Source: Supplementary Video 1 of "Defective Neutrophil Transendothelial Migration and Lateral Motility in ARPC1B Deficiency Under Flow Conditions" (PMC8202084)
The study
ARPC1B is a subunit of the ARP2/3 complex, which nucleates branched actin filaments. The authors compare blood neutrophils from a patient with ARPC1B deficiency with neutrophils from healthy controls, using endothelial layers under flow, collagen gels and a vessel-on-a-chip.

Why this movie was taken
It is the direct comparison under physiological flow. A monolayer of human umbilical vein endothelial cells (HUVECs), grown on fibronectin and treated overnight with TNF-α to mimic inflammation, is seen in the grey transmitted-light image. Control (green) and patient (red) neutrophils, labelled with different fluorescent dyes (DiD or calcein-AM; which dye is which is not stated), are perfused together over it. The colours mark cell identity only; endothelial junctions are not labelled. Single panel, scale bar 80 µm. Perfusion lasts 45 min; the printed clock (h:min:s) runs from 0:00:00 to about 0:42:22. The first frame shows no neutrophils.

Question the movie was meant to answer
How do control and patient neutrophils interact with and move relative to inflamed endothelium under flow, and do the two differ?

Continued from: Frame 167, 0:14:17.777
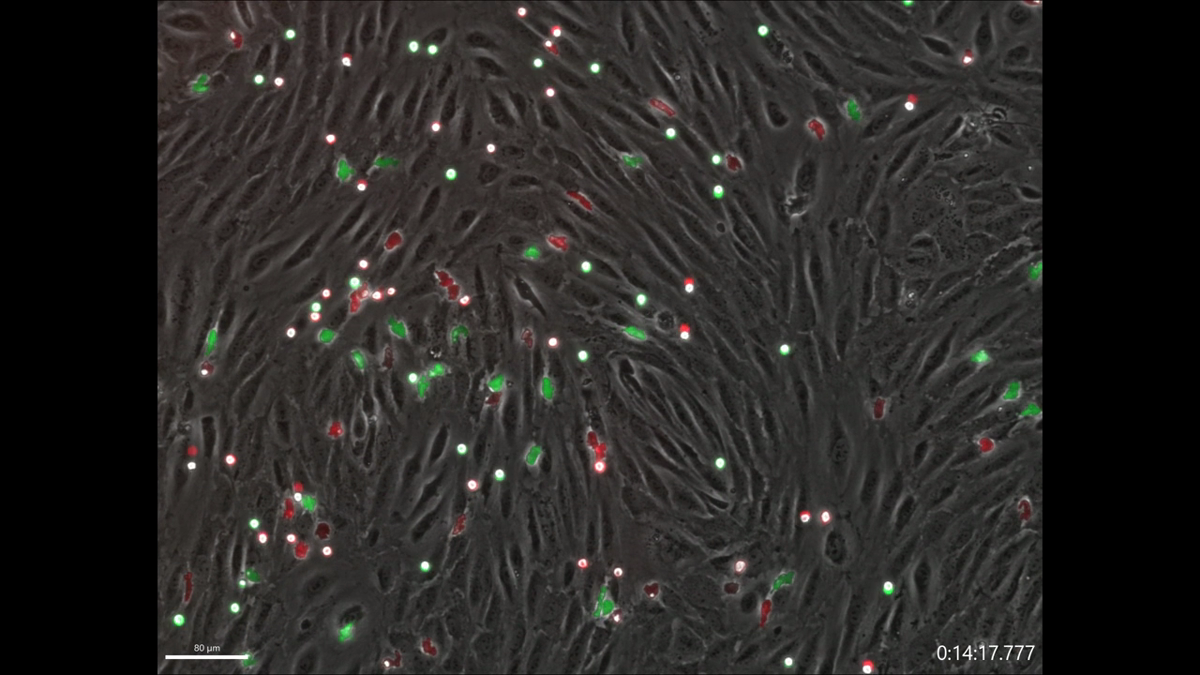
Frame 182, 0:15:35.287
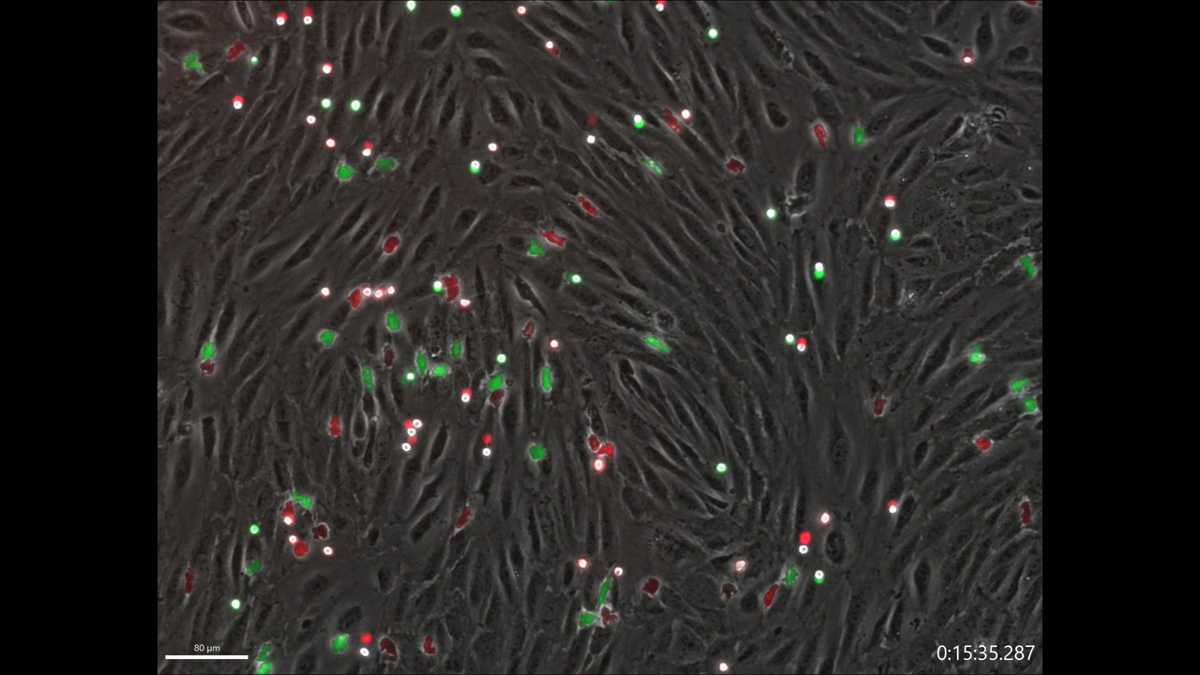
Locomotion of the dark, probably subendothelial cells remains the clearest difference, with little net change in their number. Several dark controls crawled roughly 20–25 µm in 78 s, up to nearly 20 µm/min. Two neighbours left of centre went opposite ways along the flow axis, so they were actively crawling rather than being dragged. About half the dark controls stayed within 10 µm. Most dark patient cells shifted under 10 µm, with two reaching 17–18 µm; residual ARP2/3 or myosin-driven movement may support this rarer crawling.

The hooked control became a compact oval, still dark, by 15:19, and a nearby control bent and recovered similarly. Such reshaping fits control neutrophils working past obstacles beneath the HUVECs, although it does not itself show depth.

A mixed wave of round cells crossed the upper-left endothelium around 14:59–15:19. Several round cells beside the patient chain left, while most of the chain stayed round in place, so its cells are firmly arrested on top without having crossed.

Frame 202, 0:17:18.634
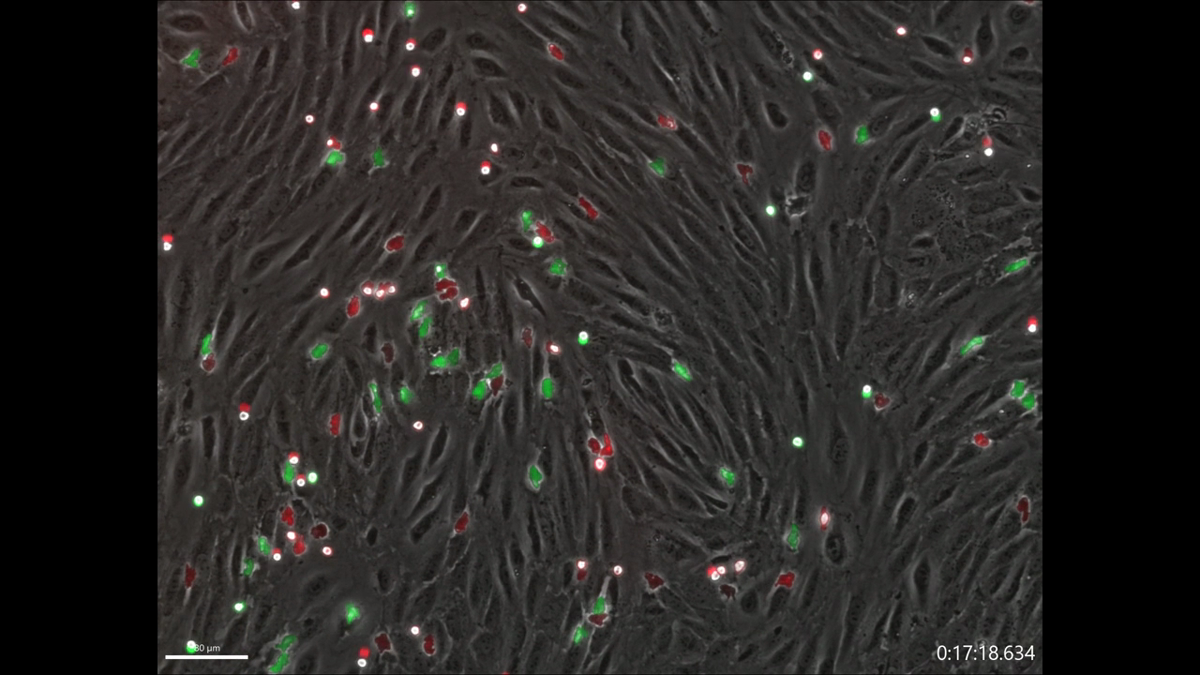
Arrested controls are again turning dark, the probable sign of crossing. At least four that were round at 15:35, mostly near the centre, flattened within the next 90 s, one of them between about 16:27 and 17:03. About 35 controls are now dark against just over 30 patient cells, but the remainder differ sharply: only about ten controls are still round, against nearly forty patient cells, some of them rolling. More than three quarters of the controls present have therefore probably crossed, and under half of the patient cells. Two round patient cells have become elongated or pointed, but most of the chain stays round, as does another patient cell near the centre that has held its site since 16:11.

The locomotion gap persists. Several controls travelled 28–38 µm in 103 s, up to about 22 µm/min, and two took opposite directions along the flow axis. One tracked along the local HUVEC long axis, perhaps guided by cell borders. Most dark patient cells stayed within about 10 µm, although one moved roughly 23 µm, consistent with poor but not absent leading-edge renewal.

Another control bent into a crescent at 16:11 and recovered while crawling, as if working round an obstacle.

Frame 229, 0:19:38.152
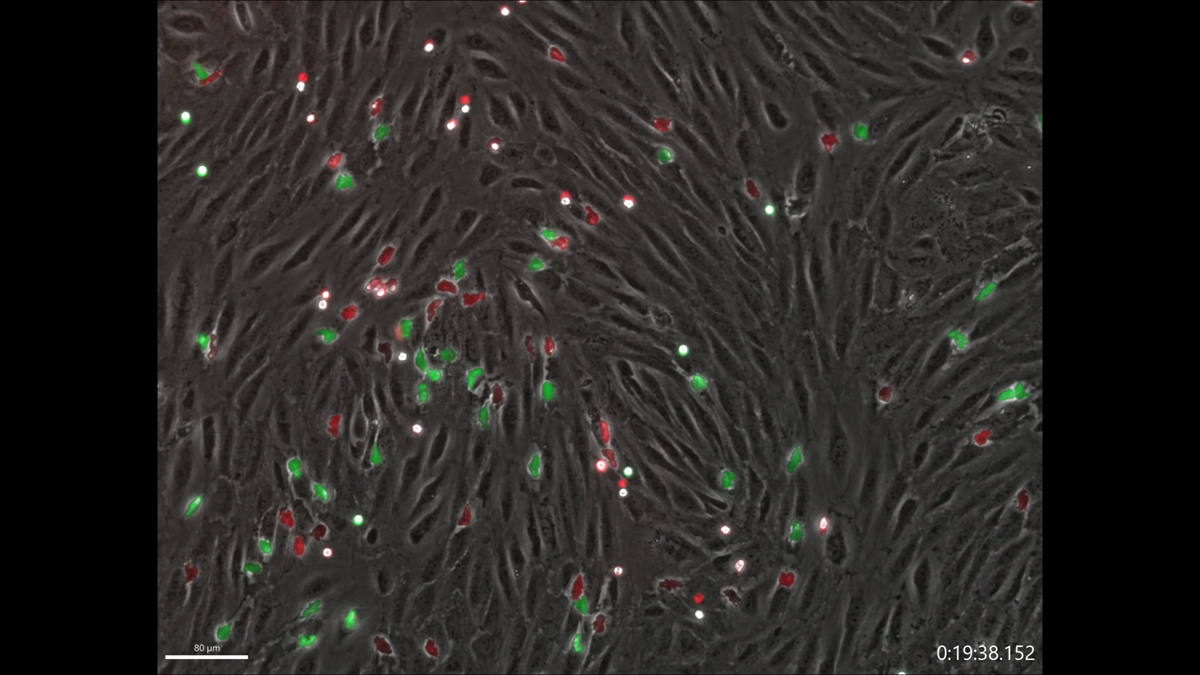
Late-starting patient neutrophils are now making the change to dark, flat cells, so delayed crossing is the likelier description than a block. Near the centre, one patient cell that was still round at 18:05 had flattened by 18:25, and another, round at 17:18, was fully dark by 19:17. Even the arrested chain now looks less round and bright, so some of its members are probably beginning to cross. Nearly 40 cells of each genotype are dark. Several patient cells still hold their sites round, but so does one control, and another control waited until after 18:51; late onset is therefore not unique to ARPC1B loss.

Locomotion still separates them. One control crawled nearly 60 µm in 140 s, about 25 µm/min, along the long side of a HUVEC, drawing out a thin rear tail, so its branched-actin front keeps renewing. Most dark patient cells moved under 10 µm; a few managed about 20–30 µm.

Round cells have fallen from nearly 50 to about 30, partly as cells cross, but probably also through reduced arrival or detachment. About 85% of the controls present are now dark, against just over 60% of patient cells.

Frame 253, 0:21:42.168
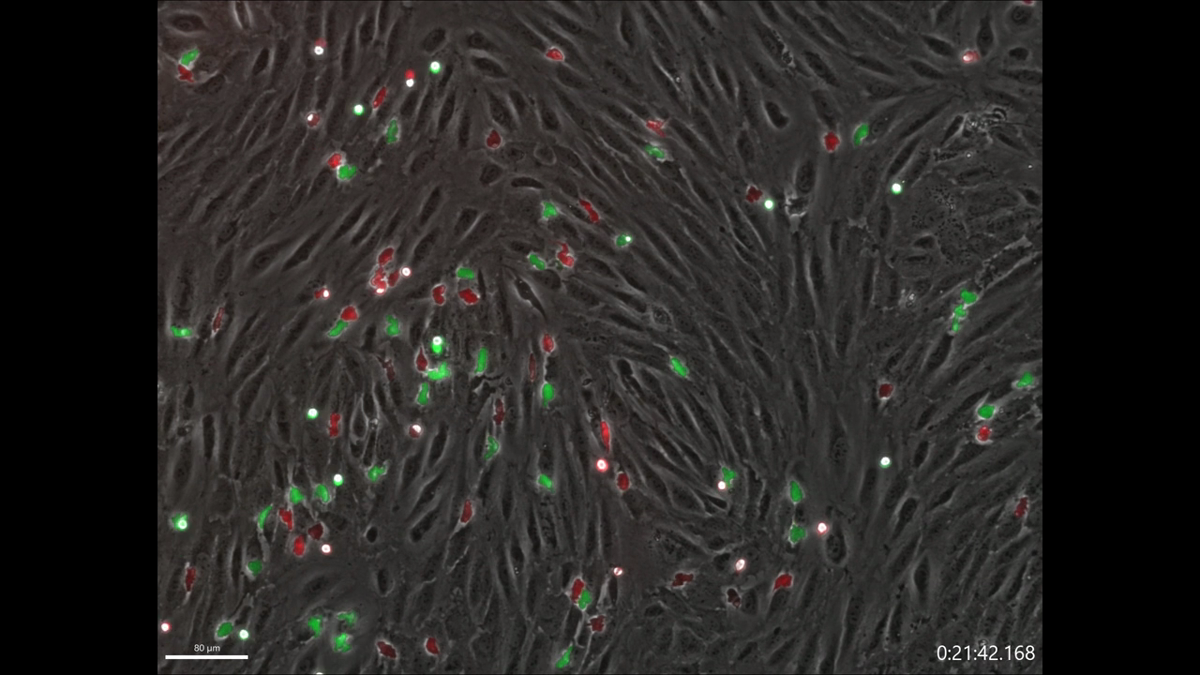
Slow-starting patient neutrophils are still converting to dark, probably subendothelial cells, and a few now crawl well. One patient cell near the centre crawled steadily about 50 µm in 124 s, roughly 25 µm/min, matching the fastest controls; another moved about 25 µm. These are exceptions: most dark patient cells shifted under 10 µm, with a typical cell moving about 4 µm, while a typical control moved about 17 µm and several covered 20–35 µm. Loss of ARPC1B therefore leaves fast crawling possible but uncommon, perhaps because residual ARP2/3 suffices in some cells.

The arrested patient chain has mostly flattened in place, and a long-round patient cell above it has darkened. A new control shows how short this lag can be: settled by 20:40, it held its site round until 21:21 and was darkening at 21:42. Several patient cells stayed round throughout, although one control did too.

A round patient cell has lodged beside a dark control since about 21:00, possibly at a shared exit site. Round cells have fallen to the low twenties, and roughly four in five cells of each genotype are now dark, so patient cells have largely caught up.

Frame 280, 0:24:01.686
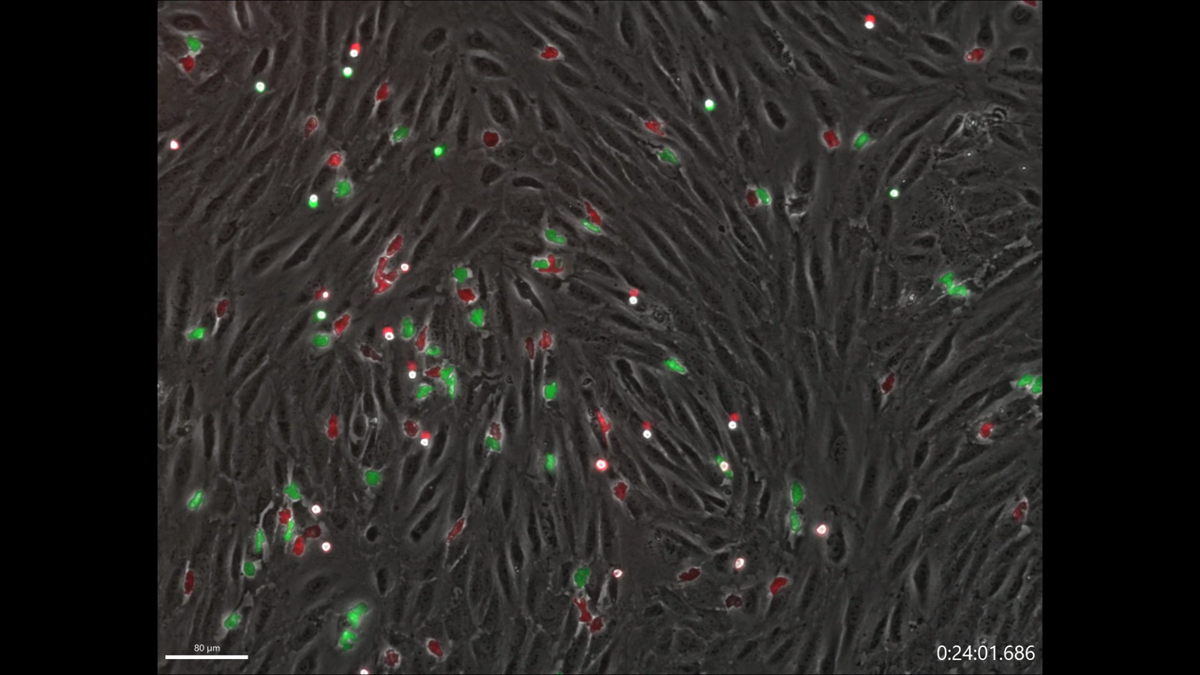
Controls still pass from arrest to crawling quickly, probably crossing on the way, while most patient neutrophils stay anchored. Three round controls had turned dark by 22:02. The one near the left edge then crawled almost 30 µm, and another, right of centre, reached a dark patient cell about 30 µm away. Near the centre, one control travelled about 43 µm in 140 s, roughly 18 µm/min.

In the lower-left group, controls rearranged and one threaded between three dark patient cells that barely shifted. Both genotypes share that endothelial patch, so the contrast probably lies in leading-edge renewal by the neutrophils. Yet one patient cell crawled nearly 50 µm, again matching good controls, and two others about 20–28 µm.

About seven patient cells held their sites round throughout, against at most one control. A control beside a patient cell darkened only after 23:35, so slow onset alone does not mark the genotype. Failure to cross for many minutes while firmly attached may mark it better.

A new patient-rich wave is rolling through at 24:01, so selectin-type capture persists.

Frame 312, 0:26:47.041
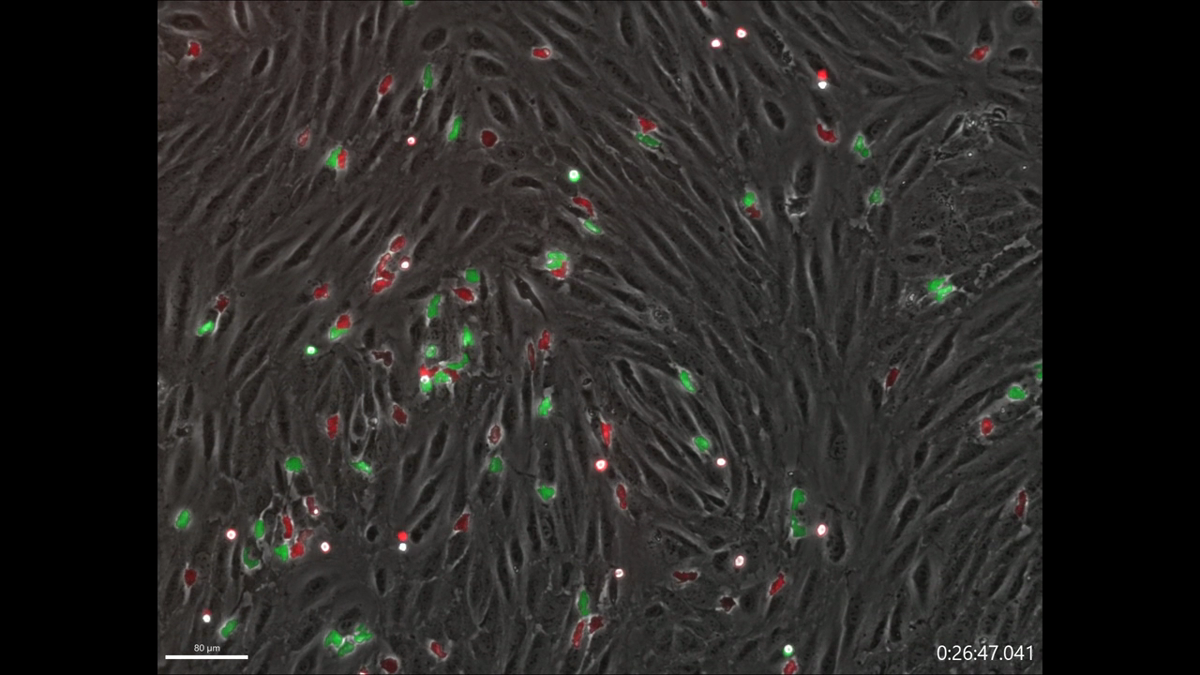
Neighbouring cells of both genotypes went from arrest to dark and flat almost together, so delayed crossing is not a feature of every patient neutrophil. Left of centre, a patient cell and a control beside it were still round at 24:27 and had both flattened by 25:24. Even so, about seven patient cells, including the one beside the chain, held their sites round for the full 165 s.

Controls continued on to crawling. One above the centre flattened within 26 s and then moved roughly 30 µm; another travelled about 60 µm along the flow axis, near 22 µm/min. Most dark patient cells shifted under 13 µm, with two reaching 20–30 µm, consistent with weaker leading-edge renewal.

Mobile controls are also gathering on patient cells that stay put. Near the centre, two flanking controls closed onto one patient cell by 26:47, and further up another control crawled about 30 µm to join one. Chemoattractant such as LTB4 could draw them in, but a shared exit site or chance contact would look similar.

The reverse change also appears. Left of centre, a dark control acquired a bright spot by 26:26 and was round and bright at 26:47. It may be rounding up or coming back out through the endothelium. Under 20 round cells remain.

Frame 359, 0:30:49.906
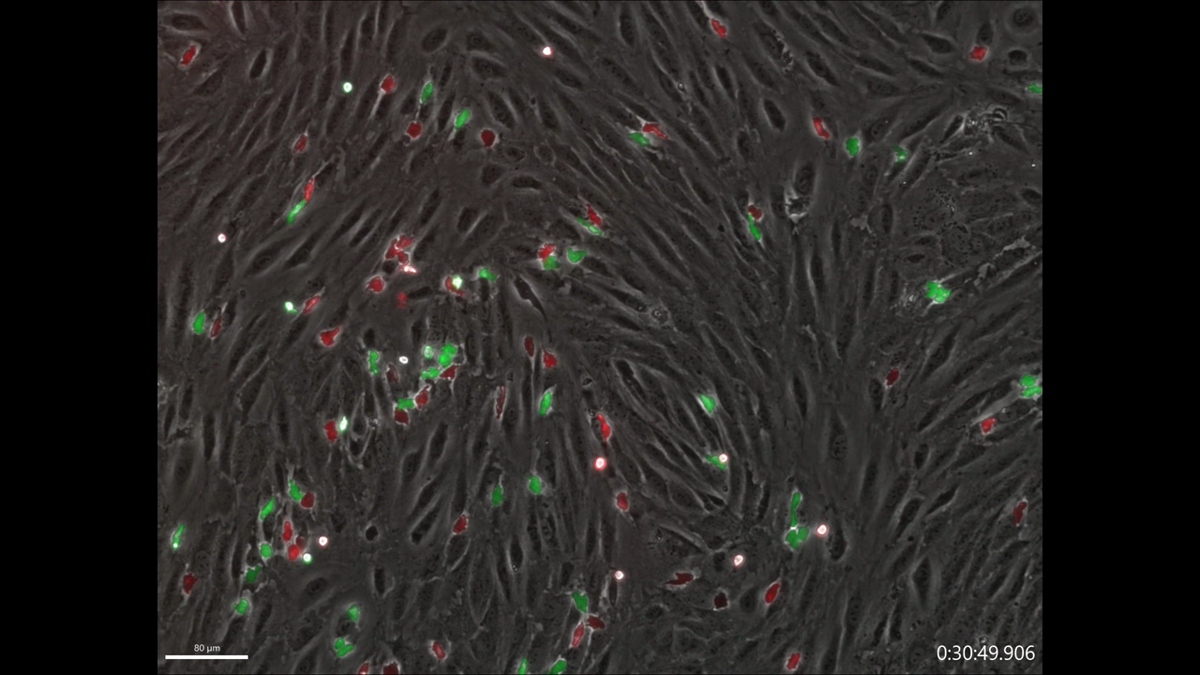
Neutrophils of both genotypes can go from dark and flat back to round and bright, so the change is not a one-way step. In controls it looks like crossing in reverse. Near the upper centre, a dark control had a bright bead at one end by 28:46, was wholly bright and compact by 29:07, and later lay across a dark patient cell. Another control left of centre made the same change beside a patient cell by 29:27, and the one already bright at 26:47 crept away with a trailing tail. The bead now grows as the dark body disappears, so these cells are probably re-emerging onto the lumen; simple rounding after lost adhesion is the alternative. One patient cell near the top edge rounded up by 28:46 and stayed at its site.

About six patient cells stayed round at held sites throughout, but the one beside the chain finally elongated after 29:27. Round cells have fallen to about a dozen.

Dark controls still crawl more: one moved about 50 µm, and another left its patient partner and travelled about 45 µm while the patient cell moved about 20 µm. The two controls flanking the central patient cell separated by 28:46, so attraction is doubtful. At upper left, however, a patient cell followed a control for over 40 µm along the local HUVEC axis.

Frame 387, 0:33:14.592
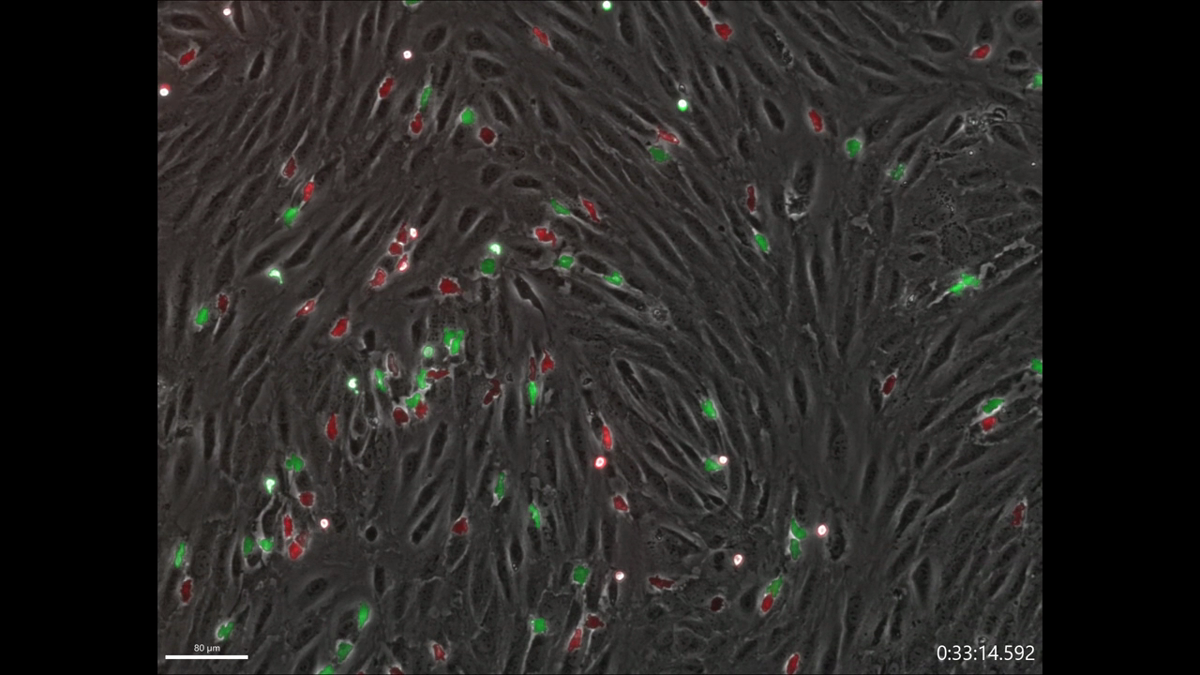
Inflamed endothelium still supports rolling, and the opening minutes' steps continue in parallel. Two round controls crossed it at a steady 3–5 µm/s, a typical selectin-rolling speed, which also reveals the downstream direction. Three compact, bright controls left of centre crept that way, 35–50 µm in 145 s, over ten times slower. Two left no dark control at their earlier sites beside patient cells, which fits these same cells having come back up into the flow. Once on top they face shear, so weak adhesion and drag could explain their creep as well as crawling.

The patient cell that rounded up near the top edge began flattening again by 32:48, so reversal does not end its capacity to go back. About five other patient cells held their sites round; another drifted about 18 µm downstream.

Dark controls crawled 30–45 µm, several across or against flow, which drag cannot explain and which fits cells sheltered beneath the HUVECs. Most dark patient cells moved under 15 µm, with two near 23 µm. Controls joined some patient cells and left others, so lasting attraction remains doubtful.

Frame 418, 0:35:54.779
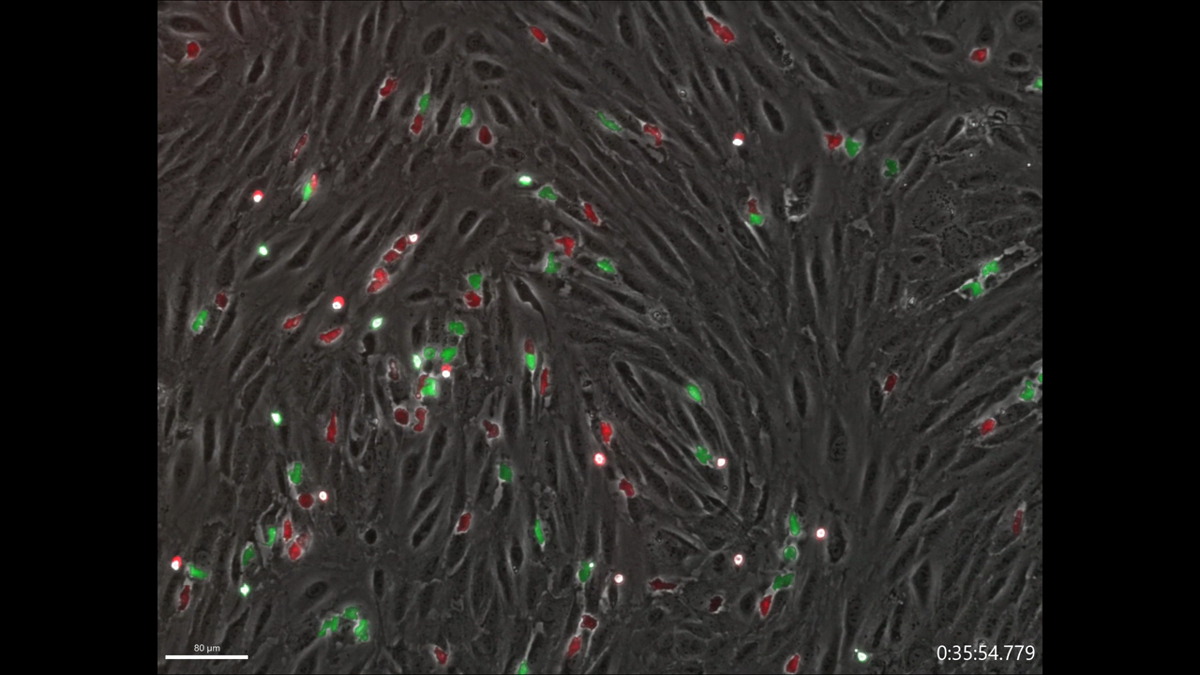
Compact, bright controls keep creeping downstream while most round patient cells stay pinned, so similar shapes conceal different adhesion. Four compact controls moved roughly 28–75 µm in 160 s, and one stretched thin before becoming compact again, suggesting adhesion and contractility as well as drag. Under the same flow, about six round patient cells barely shifted, including the one at the chain's end; another crept about 27 µm. A dark control in the central cluster became round and bright by 34:37, so neutrophils are probably still re-emerging. Conversely, a round patient cell in the chain had probably turned dark by 34:06, extending late crossing.

One dark control left its patient partner and crawled nearly 60 µm along the local HUVEC axis, about 22 µm/min, while the patient cell moved about 16 µm. Several dark patient cells still managed 25 µm or more, and two reached controls, so joining is not only the controls' doing. Three controls also gathered in an arc near the lower edge without patient cells, perhaps following shared cues or a HUVEC border.

A patient-rich rolling wave arrived after 35:03, so capture persists.

